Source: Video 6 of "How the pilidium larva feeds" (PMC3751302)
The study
The authors use high-speed video of lab-reared pilidium larvae of the nemertean worm Micrura alaskensis, mostly two to four weeks old, to work out how they feed on small swimming algae such as Rhodomonas.

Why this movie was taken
It looks at the cilia along the edges of the two lappets (the flaps of the larval body, here upper and lower, pointing right) while the larva is feeding. A primary ciliated band runs along each lappet margin; a second, inner ciliated band runs parallel to it, about 5 µm away, on the inner side. The larva is unlabelled, in transmitted light (apparently DIC), seen in frontal view, looking along the slot between the lappets. It appears to be held by a capillary at the left. Only one focal plane is recorded, so food cells may be out of focus. Recorded at 500 frames per second (2 ms per frame), played at 30, about 16x slowed. No clock is printed; whether the whole file is continuous is not stated. An enlarged inset of a lappet margin is present in the last frame. Scale bar 50 µm.

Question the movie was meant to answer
What do the lappets and their ciliated bands do during feeding, and does ciliary beating change in either band?

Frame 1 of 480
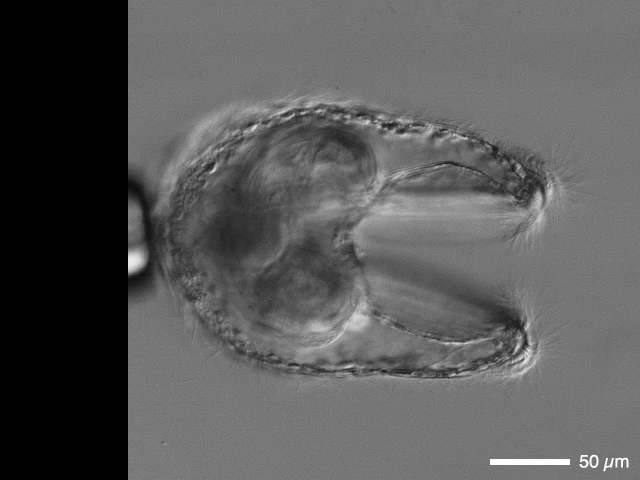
The pilidium is a swimming, feeding larva whose ciliated epithelium encloses a gelatinous blastocoel crossed, as other work shows, by muscle and nerve. Its domed upper body, apparently held by the capillary near the apex, contains rounded, dense masses that are probably the gut, perhaps with juvenile rudiments. Two lappets extend from it, each with a granular outer epithelium and a thin inner one that bows into the lappet. They flank the vestibule, the space leading back toward the mouth.

In pilidia generally, the long cilia of the primary band drive the swimming and feeding current, and muscles can reshape the lappets. Tethering turns swimming into flow past a stationary body. The movie can therefore test whether catching an alga involves lappet movement, a change of beat in the primary or inner band, or both.

At this moment the larva holds its vestibule open, with the lappet margins roughly 80 µm apart, and no algal cell can be recognised between them. Long cilia fan outward from both margins and shorter ones fringe the dome. The fans suggest cilia at different phases of their stroke, as expected of an active band, but one frame cannot prove beating, and the inner band, only 5 µm away, cannot be confidently separated. I take this as the resting, open posture for comparison.

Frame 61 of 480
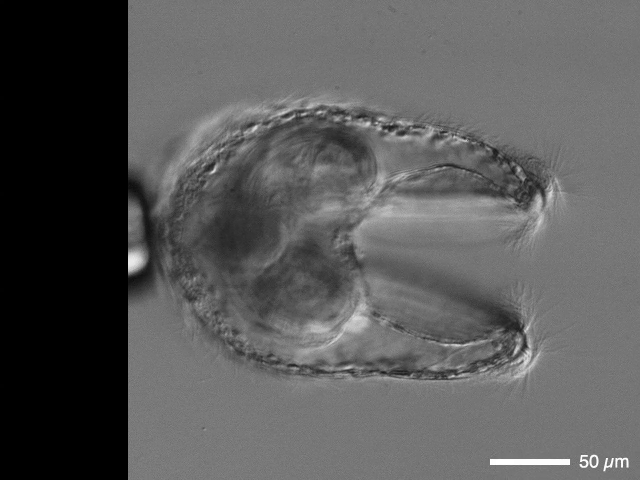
The larva keeps its outer marginal cilia beating while holding the lappets still, so it maintains a current without any capture movement. Over these 120 ms the vestibule stays equally open and the thin inner epithelia keep their curvature. On the lower lappet the outer cilia, probably the primary band, sweep one after another across the tip from the outer epithelium toward the vestibule, each crossing in roughly 20 ms. That matches other work, in which the primary band beats toward the vestibule and drives the swimming current (PMC5655816). The upper lappet's outer cilia sweep the same way.

A small suspended particle beside the dome supports this. It drifts steadily toward the lappet end, about 27 µm in all, or roughly 0.2 mm/s, while the tethered body stays put. Water passing from apex to lappets is what a pilidium, which swims apex first, should generate.

The cilia facing the vestibule do not share this beat. They hold an erect fan that only wavers slightly, so they are probably the inner band at rest. No alga is recognisable in the vestibule, so this is the baseline, with no sign of muscle contraction or arrest of the primary band.

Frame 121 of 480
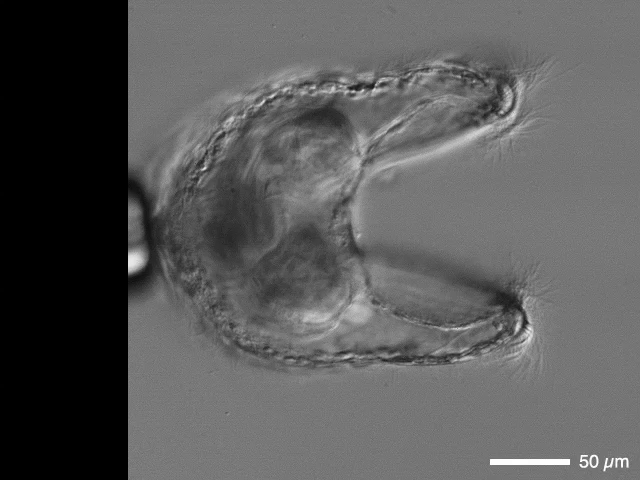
The larva has shifted from steady pumping to a fast opening movement that looks like a capture response. The upper lappet swings outward in about 55 ms, its tip travelling nearly 60 µm and peaking near 2 mm/s. The lower lappet flexes outward by only about 6 µm, so the tip gap widens from about 80 to about 135 µm. The lappet bases also part by about 15 µm, so the vestibule widens at its back too. The whole body then tilts about 5° toward the opened side, carrying the lower lappet with it, and the gap eases to about 125 µm. Cilia cannot bend a lappet this quickly, so muscle probably does it. The outer epithelium buckling inward near the upper lappet's base fits local shortening there.

Within about 15 ms of the first lappet movement, both ciliary groups on the lower lappet switch. The outer, probably primary, cilia stop crossing the tip and swing back to the outer side. The previously resting vestibular cilia, probably the inner band, start sweeping outward over the margin, the opposite direction.

About 30 ms into the swing, a blurred, roughly alga-sized body appears and moves inward toward the back wall near the upper lappet's base, slowing from about 1.7 to 1 mm/s, far faster than the drifting particle. Sudden enlargement of the vestibule probably sucks water and prey inward, although cilia may contribute. Ingestion is not shown.

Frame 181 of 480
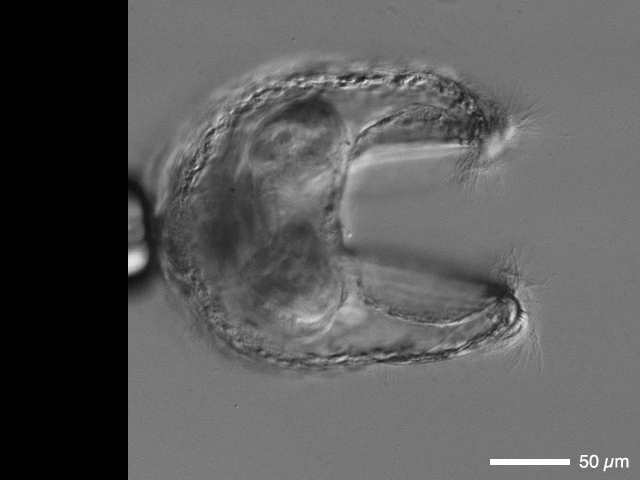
The larva is now partly undoing its capture movement. The upper lappet swings back inward over about 50 ms, its tip moving some 20 µm, then holds almost still. The tip gap falls from about 125 to about 100 µm, still wider than the resting 80 µm, so the vestibule stays enlarged. The return is somewhat less than half as fast as the opening.

As the lappet returns, its outer epithelium loses the dent near the base and becomes convex, while its inner epithelium arches again. That supports muscle shortening during the opening. The muscle has probably relaxed in part, letting the blastocoel gel recoil, although an opposing muscle could also pull the tip in. The vestibule's back wall also retreats about 6 µm toward the apex.

The alga-sized body disappears near the lappet base within 20 ms. It may have left the focal plane or moved toward the mouth; swallowing is not shown. On the lower lappet the outer cilia stay on the outer side, drifting slowly without crossing the tip, while the vestibular cilia go on sweeping outward. The current has dropped accordingly: the particle outside the body now drifts at only about 0.06 mm/s, a quarter or less of its earlier speed. That independently supports arrest of the primary band's propulsive stroke, although the body's tilt may also have altered flow there.

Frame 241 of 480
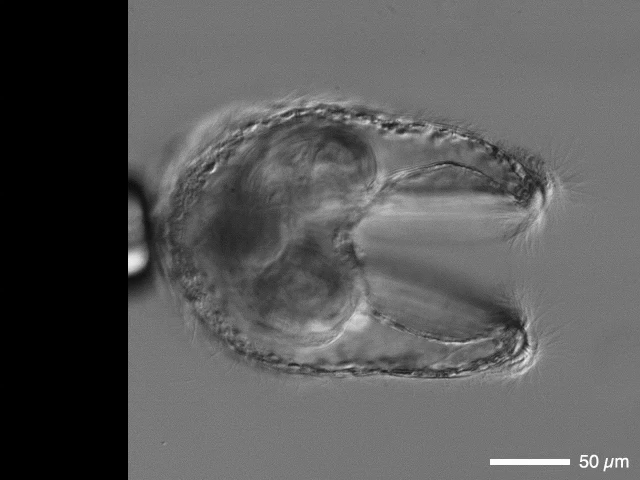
The larva holds its partly reopened posture for about 100 ms, so the vestibule stays enlarged well after the fast swing. The upper lappet scarcely moves, the tip gap narrows only slightly, to about 95 µm, and both inner epithelia keep their curvature. Sustained muscle tone or slow recovery of the blastocoel gel could explain this; the frames cannot tell which. The two ciliary groups behave differently throughout the hold. On the lower lappet the outer cilia stay gathered on the outer side, drifting slowly, while the vestibular cilia sweep outward over the margin again and again. The upper lappet shows a similar but less clear pattern: its vestibular cilia now stroke, and a tuft of outer cilia is held at the tip although some strokes may persist. The particle outside still creeps at about 0.05 mm/s, so the main current remains low. No alga is recognisable in the vestibule, and its fate remains unknown.

I would not read the final posture as a closing movement. Between two successive frames, 2 ms apart, the tip gap returns to about 80 µm and the dome, gut outline and vestibule wall all change together. The new frame repeats the opening frame of the movie, so it is a cut to a replay. The time the larva needs to recover therefore remains unmeasured.

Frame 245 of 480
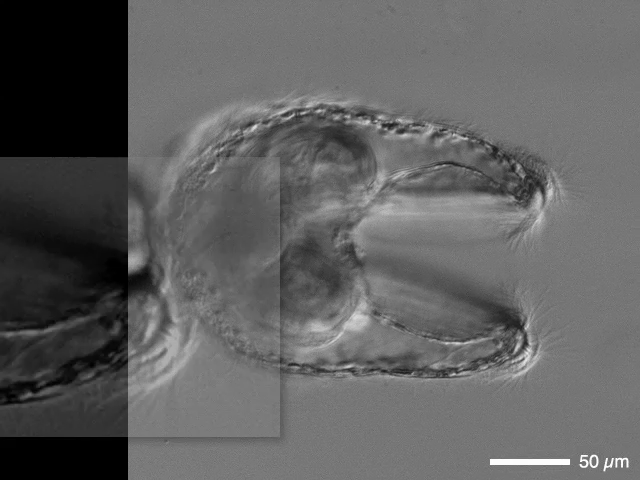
The larva is back in its pre-capture state because the footage replays from the start, and it is moving, not held. The lappets, vestibule and gut keep the resting posture as they did in the first pass, while the outer cilia at both tips shift by small steps over these 8 ms, less than half the roughly 20 ms a stroke takes to cross the tip. The vestibular fan hardly moves, as before. Nothing here is ciliary arrest of the primary band, and nothing here says anything about recovery. The apparent fading of the dome comes from an enlarged view being laid over it.

The enlargement is the lower lappet's margin at twice the size. Its granular outer epithelium and thin inner epithelium meet at the tip, where long, curved cilia sweep around the edge, probably those of the primary band. A fine strand crosses the blastocoel between the epithelia. It could be a muscle fibre, which would suit the proposed muscular control of lappet shape, but its identity is unproven.

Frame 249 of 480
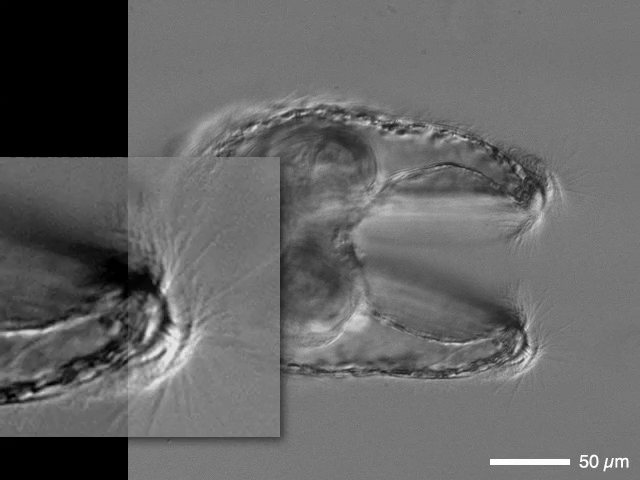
The larva continues its pre-capture beat as the replay runs on. Both lappets and the vestibule hold their posture for another 8 ms, while outer cilia on both margins change position slightly and the vestibular cilia stay in place.

The now clearer enlargement sharpens the anatomy. The lower lappet's margin carries two groupings of cilia. One stands on the side facing the vestibule. The other lies around the outer part of the tip, where some cilia curve back along the outer epithelium and others project fairly straight, reaching roughly 25–30 µm. The outer grouping probably belongs to the primary band, with cilia caught at different stroke phases. The vestibular grouping is probably the inner band. The two fans seem more than 5 µm apart, but the primary band is itself broad, about 15 µm in a close view of another larva from the same study, so that spacing does not count against it. Their behaviour is the better guide: the outer group beats while the vestibular group rests.

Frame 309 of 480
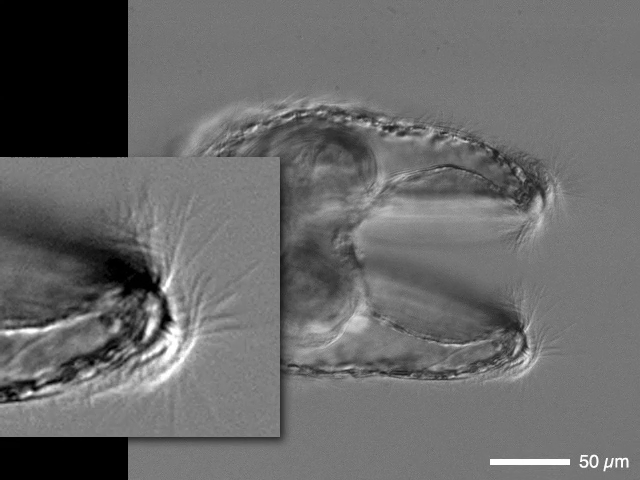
The larva's primary band is beating while its lappets hold the resting posture. On the enlarged lower lappet, outer cilia leave the outer epithelium and sweep across the tip toward the vestibule, following one another in waves and each crossing in roughly 20 ms. Other work gives this as the direction in which the primary band beats to drive the swimming current (PMC5655816), so these are probably the effective strokes.

The cilia facing the vestibule behave differently. Followed frame by frame, they remain an erect fan whose individual cilia only waver by a few degrees, without one full sweep in well over 100 ms. They are therefore at rest rather than beating in phase with the views, which strengthens the case that they are the inner band; in other work that band beats during prey capture (PMC5655816).

One or two long, straight cilia also project from the margin and keep the same direction while the primary cilia pass around them. They could be sensory: pilidia of another species have marginal sensory cells with a single long cilium (PMC3670813), but their identity here is a guess.

The lappet gap stays near 80 µm, with no recognisable alga, so this remains the pre-capture state.

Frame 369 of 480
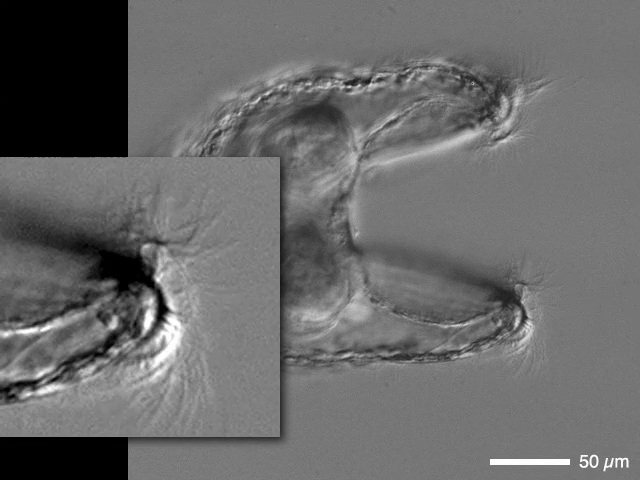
The larva repeats the capture sequence already described, frame for frame: the upper lappet swings out over about 55 ms, a faint alga-sized body then moves toward the back wall below its base, and the lappet has begun to fold back as that body disappears. This is the same event replayed, not a second capture.

The enlargement, which is aligned to the moving lower lappet, shows what its cilia do. Within 10 ms of the upper lappet's first movement, the outer, probably primary, cilia stop sweeping toward the vestibule. Over about 25 ms they swing back together across the tip to the outer side, against their working stroke. They then gather into a curved tuft and no longer cross the tip. A few milliseconds after that reversal begins, the vestibular fan, until then at rest, tips outward over the margin and its cilia begin repeated strokes from the vestibule outward, sometimes bunching into a small knob. Other work reports that the inner bands beat opposite to the primary band during prey capture (PMC5655816), which identifies this group more firmly. Tilting of the margin cannot explain it, because the lappet tip itself stays aligned in the enlargement while the two groups change in opposite ways. Swallowing is not shown.

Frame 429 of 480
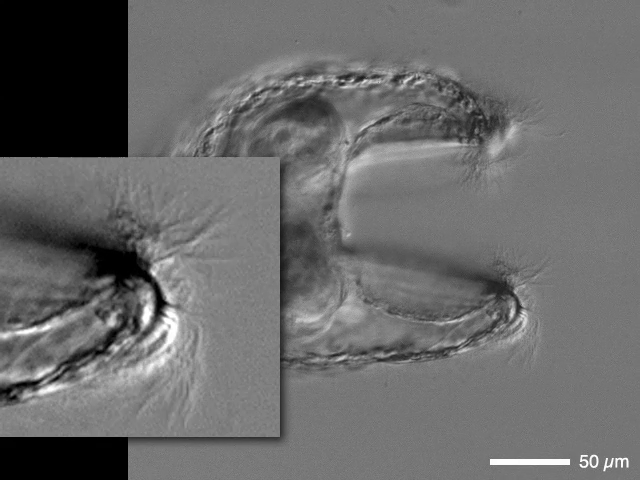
The larva now gives its clearest evidence that the two ciliary groups are controlled separately. On the nearly still lower lappet, the outer cilia, probably the primary band, stay gathered in a curved tuft away from the vestibule for these 120 ms. Individual cilia drift slowly within the tuft, but none sweeps across the tip, where before capture strokes passed continually. This is a local, temporary arrest of the propulsive stroke rather than complete stillness.

The vestibular cilia, probably the inner band, sweep repeatedly outward over the margin, so they beat, and in the direction opposite to the primary band's stroke. The margin's knob comes and goes with them, suggesting bunched cilia rather than fixed anatomy.

Holding the primary cilia probably reduces the current, as the slowed particle drift at this stage of the first pass suggests, while the inner cilia may form a barrier that helps retain prey. Neither retention nor swallowing is visible. Meanwhile, the replayed upper lappet folds back, then holds with the vestibule still enlarged.

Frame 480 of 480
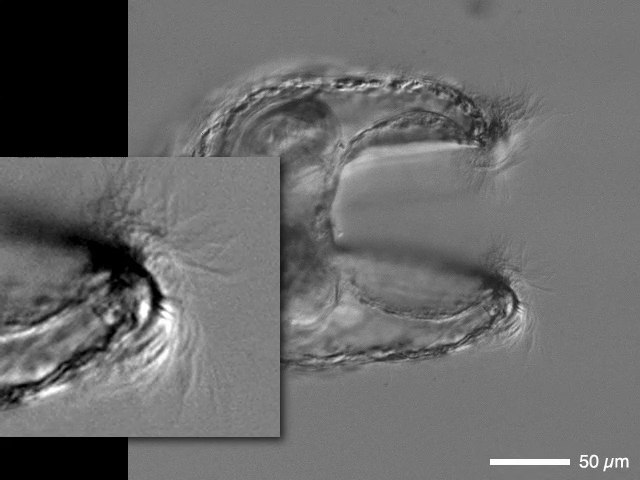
The larva keeps its primary cilia held while the inner group beats, now for nearly 300 ms on the lower lappet. The outer cilia stay swept back in the same tuft; some drift slowly between the outer epithelium and the tuft's edge, but none makes the sweep across the tip that drove the current. Beside them, the vestibular cilia, probably the inner band, keep arching outward over the margin in repeated strokes. Such independence within one margin probably reflects separate neural control of the bands. Pilidia of another species have two marginal nerve bundles in their lateral lobes, the outer one beneath the ciliary band (PMC3670813), which would suit this, although no nerve or calcium signal is visible here.

Both lappets hold their shape and the tip gap stays near 95 µm, but the vestibule's back wall retreats another 5 µm or so toward the apex. About half of this is shared by the gut and dome, which shift slightly toward the capillary. The vestibule thus deepens a little without a new lappet swing, perhaps through slow muscle action.

The movie therefore links fast lappet opening with primary-band arrest and a switch of the inner band from rest to beating. It ends before the primary cilia restart, the lappets fully recover or swallowing is shown.

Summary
The pilidium drives a feeding current with its primary ciliated band and reshapes its vestibule, probably by muscle pulling against the blastocoel gel. From 0 to about 150 ms, it held its lappets about 80 µm apart while outer, probably primary, cilia swept toward the vestibule and the vestibular, probably inner-band, cilia rested. The upper lappet then swung outward in about 55 ms, widening the gap to about 135 µm, and an alga-sized body moved inward. Within about 15 ms of the swing's start the primary cilia stopped and folded back and the inner cilia began beating outward. By about 300 ms the lappet had partly returned. The larva then held a gap near 95–100 µm to about 480 ms, when the footage restarts.

The second half (frames 241–480) repeats the first frame for frame, with the lower lappet enlarged twofold, so its frame times are not additional larval time. The primary cilia stayed swept back, drifting slowly, for nearly 300 ms, to the end. A particle outside the body drifted at about 0.2 mm/s before capture and about 0.05 mm/s after it, so the current fell. Neither recovery nor swallowing was shown.

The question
Largely answered. During an apparent capture, the upper lappet swings out and enlarges the vestibule (frames 77–105), then partly returns and holds (125–240). On the lower lappet, primary cilia beat continually toward the vestibule before capture (1–79), then stop crossing the tip and are held on the outer side (from about 95). The inner cilia change from a resting, erect fan to repeated strokes in the opposite direction (from about 84). The upper lappet shows a similar but less clear switch. In other work too, the primary band beats toward the vestibule and the inner bands beat in the opposite direction during prey capture (PMC5655816).

The lappet movement and the ciliary switch are clear. The arrest is of the propulsive stroke, not of all motion, since held cilia still drift. Band identity is inferred from position and behaviour, beat frequency was not established, and prey contact and ingestion remain unseen.

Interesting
1. The upper lappet's tip travels nearly 60 µm, while the lower lappet flexes outward only about 6 µm and is then carried inward about 20 µm, mostly by a 5° tilt of the whole body. The larva may activate lappet muscles locally, toward the prey, yet the cilia of the barely moving lappet switch too. The asymmetry is clear, but its cause is uncertain. Touching each lappet with an alga or bead while imaging calcium in muscle and nerve would test this.

2. The alga-sized body moves inward at 1–1.7 mm/s, whereas a particle outside drifted at about 0.2 mm/s before capture and slowed afterwards. Vestibular expansion may therefore create suction just as the ciliary current is switched off. I am moderately confident, since one blurred body cannot map flow. Particle tracking with muscle or cilia separately inhibited could separate their contributions.

3. One or two long, straight cilia on the lower margin stay fixed while primary cilia beat past them, and are deflected as capture begins. They may be sensory, like the single cilia of marginal sensory cells in another pilidium (PMC3670813), and could detect prey or flow. Their stillness is visible, but their role is speculative. Deflecting single cilia with a fine probe while watching the lappets and bands would test it.

